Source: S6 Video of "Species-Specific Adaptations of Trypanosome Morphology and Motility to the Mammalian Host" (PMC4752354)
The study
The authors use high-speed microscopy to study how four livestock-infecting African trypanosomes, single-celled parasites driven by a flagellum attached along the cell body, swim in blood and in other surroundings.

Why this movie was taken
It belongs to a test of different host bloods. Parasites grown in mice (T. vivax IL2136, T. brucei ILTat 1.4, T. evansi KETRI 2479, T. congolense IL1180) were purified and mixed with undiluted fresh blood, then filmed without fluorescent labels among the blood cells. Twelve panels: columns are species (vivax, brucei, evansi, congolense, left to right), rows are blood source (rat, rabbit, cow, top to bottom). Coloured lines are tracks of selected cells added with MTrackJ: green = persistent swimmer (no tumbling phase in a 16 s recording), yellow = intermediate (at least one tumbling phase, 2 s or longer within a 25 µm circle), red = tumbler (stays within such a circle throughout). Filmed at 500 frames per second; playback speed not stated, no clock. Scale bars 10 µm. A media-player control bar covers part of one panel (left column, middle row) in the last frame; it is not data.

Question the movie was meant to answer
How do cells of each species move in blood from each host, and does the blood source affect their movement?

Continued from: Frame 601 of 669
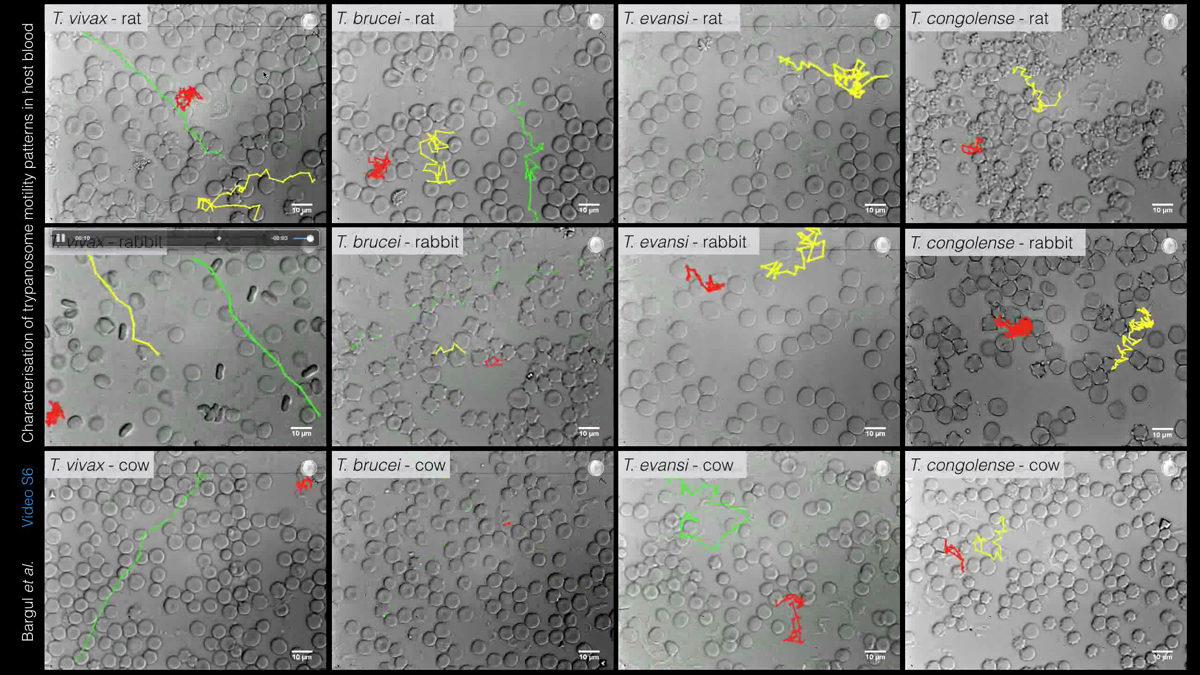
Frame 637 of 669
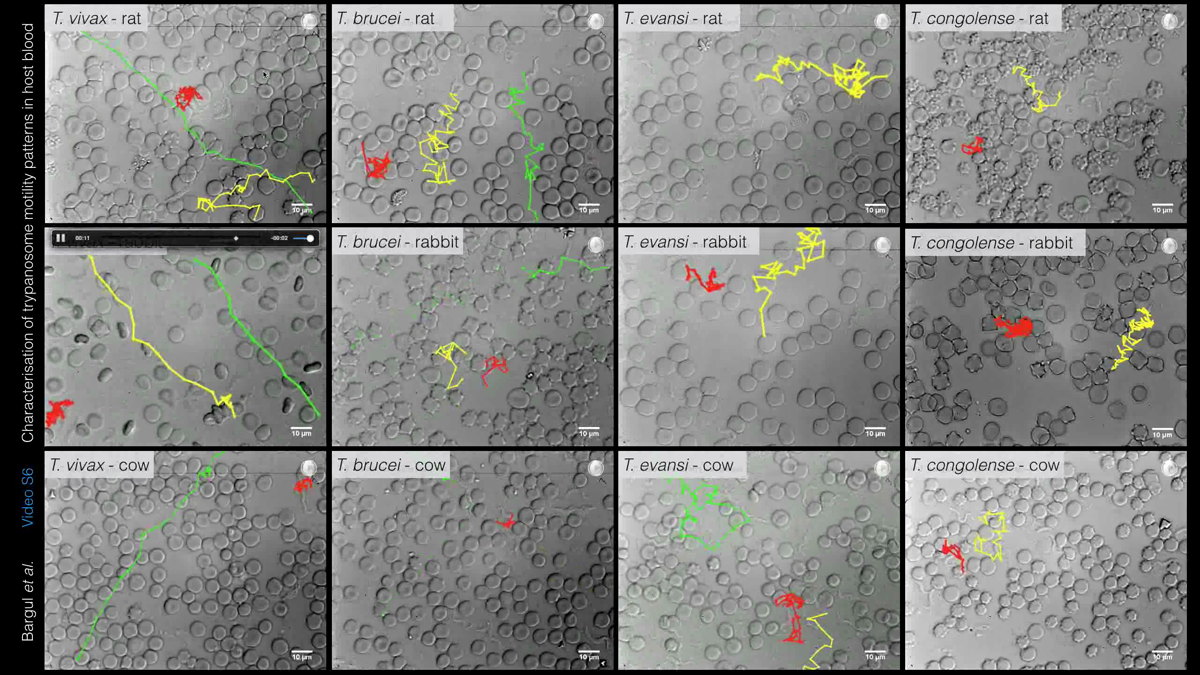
The movement here is replayed, but the T. vivax-rabbit replay now shows how the intermediate cell stops running, and it stops abruptly. After its turn, it advances about 35-40 µm without obvious slowing until it reaches the red-cell stack. It then doubles back within the next sixth of the interval and spends the rest folding its path inside roughly 15 µm, with a last short leg past the stack. Its flagellum therefore probably keeps working but loses sustained tip-to-base waves, rather than running down gradually.

The stack lies nearly level as the parasite arrives, then tilts steeply and bunches up just after the parasite doubles back, so the two probably touched. That timing makes contact a candidate trigger, by blocking the leading flagellar tip or bending the wave; in other work, tight obstacles make T. brucei reverse its beat (PMC3499580). Chance remains possible: this is the same single encounter, another T. vivax passed the stack without stopping, and delayed refresh could blur the order.

T. congolense in rabbit blood remains unchanged, consistent with a held recording.

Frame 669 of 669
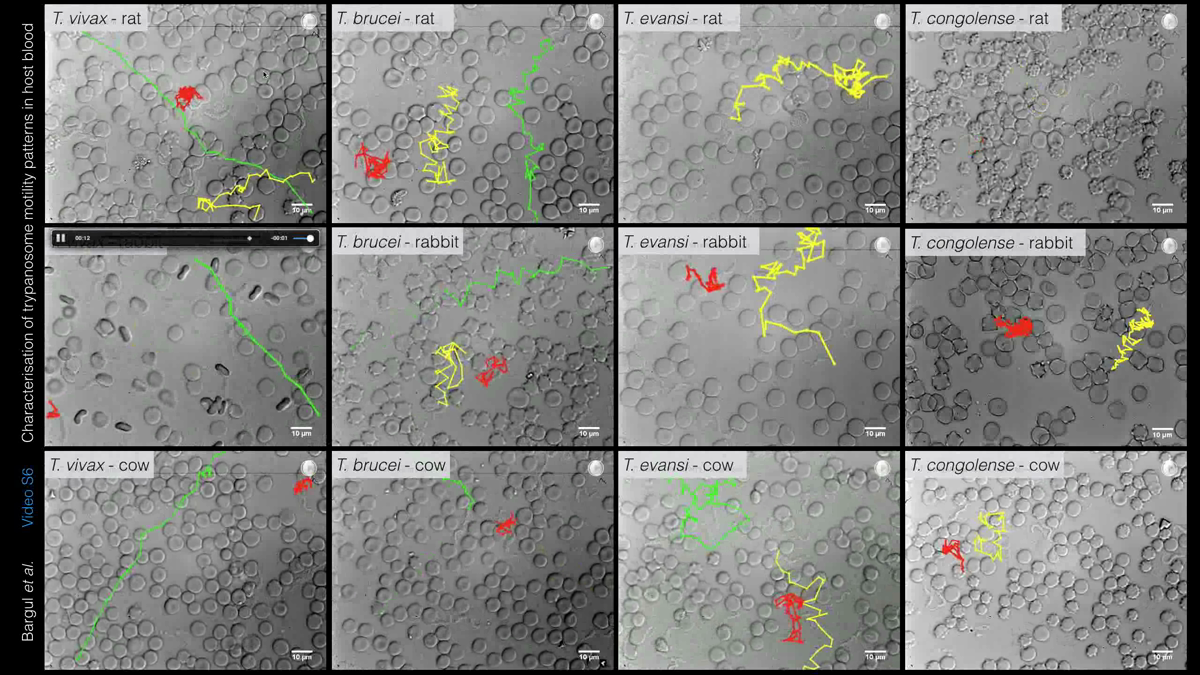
All the movement here is replayed, but the T. vivax-rabbit replay gives the clearest sign that the persistent cell swims under its own power. It crosses more than 90 µm while nearby red cells standing on edge and the short stack turn or shift by only a few micrometres, and the tumbler adds only a few short legs. Flow strong enough to carry the parasite should have moved these loose cells too. Uneven steps in its advance fit delayed refresh, and nothing shows that it pauses. Its flagellum probably sustains tip-to-base waves throughout.

The stack already turns slightly, by perhaps 20°, before the intermediate's track appears and as the untracked T. vivax slips past it. It is therefore a loose, easily jostled cluster. Its much steeper tilt just after the intermediate arrived still fits contact with that cell, though this remains one encounter.

T. congolense-rat loops, and its rabbit recording remains held. Across these samples, T. vivax makes smooth runs, T. brucei zigzags, T. evansi winds and T. congolense stays local. This favours species over host blood as the main influence, but a few selected tracks cannot exclude a host effect.

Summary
Trypanosomes swim by sending bending waves along a flagellum attached to the body. Other work on T. brucei shows that sustained tip-to-base waves pull the cell forward, that sustained base-to-tip waves drive it backward, and that alternating waves make it tumble (PMC3499580). The beat is not resolved here, so mode changes are read from paths. By frame 85, T. vivax had run about 100 µm in rabbit blood while a tumbler beside it stayed local. Runs of about 125 µm in cow blood (165) and 140 µm in rat blood (229-291) followed. T. brucei advanced in zigzags (85-325). T. evansi alternated tangled turning with directed legs (165-409) and looped around red cells in rabbit blood (263-455). T. congolense kept reorienting locally, its intermediates spanning only about 30-35 µm in all three bloods by frame 491. Switching between running and tumbling went both ways, so mode is partly a passing cell state. Red cells were loose obstacles that shifted or regrouped. Growth of tracks after each sample's loop is replay; T. congolense–rabbit instead ends near frame 465 and is held. There is no clock, so frame numbers give order only.

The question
Partly answered. Path style followed species more than host blood: T. vivax made long, smooth runs, T. brucei zigzagged, T. evansi wound and looped, and T. congolense stayed local, with no persistent swimmer tracked in any blood (frames 165, 219, 325, 409, 491). Confinement is not a fixed limit of T. congolense, because a companion recording of this study shows one running roughly 50 µm in mouse blood before tumbling. Persistent swimmers were tracked in all three bloods for T. vivax and T. brucei, and in rabbit and cow blood for T. evansi. Different modes coexisted within single samples, so blood alone does not set them. However, one to three selected cells per sample cannot give mode frequencies, and fast swimmers crossed the view early, so their later behaviour is unseen. Unequal looping prevents speed comparisons between samples, and crenation varied, so a moderate host effect cannot be excluded.

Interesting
1. The intermediate T. vivax in rabbit blood ran nearly as far and as fast as the persistent cell, then stopped abruptly at a red-cell stack and tumbled there (115; replay 637). Contact may disrupt the wave at the leading flagellar tip. Against this, an untracked T. vivax slipped past the same stack without stopping (1-25; replay 533-545), and the legend of a companion recording describes T. vivax only briefly changing its waveform against resistance. Low confidence: one encounter, shown repeatedly. Test: film many collisions with red cells or beads at resolved beat, compared with spontaneous switches.

2. The persistent T. evansi in rabbit blood closed three loops, each around one or two red cells, the second turned opposite to the first and third, and then began another lap of the third (263-455). One fixed turning bias cannot explain this, so the cell may be steered along red cells; switching glass surface or wave direction between loops would also reverse the turn. High confidence in the looping and its reversal, low to moderate in the cause. Test: three-dimensional tracking away from glass, with and without red cells, scoring loop sense and wave direction.

3. T. brucei paths carried small sideways steps and backward spurs, while T. vivax paths were smooth (531). T. brucei may reverse its beat briefly and often. Moderate confidence, because tracking interval or body rotation could contribute. Test: track both species at identical intervals and score wave direction at 500 frames per second.

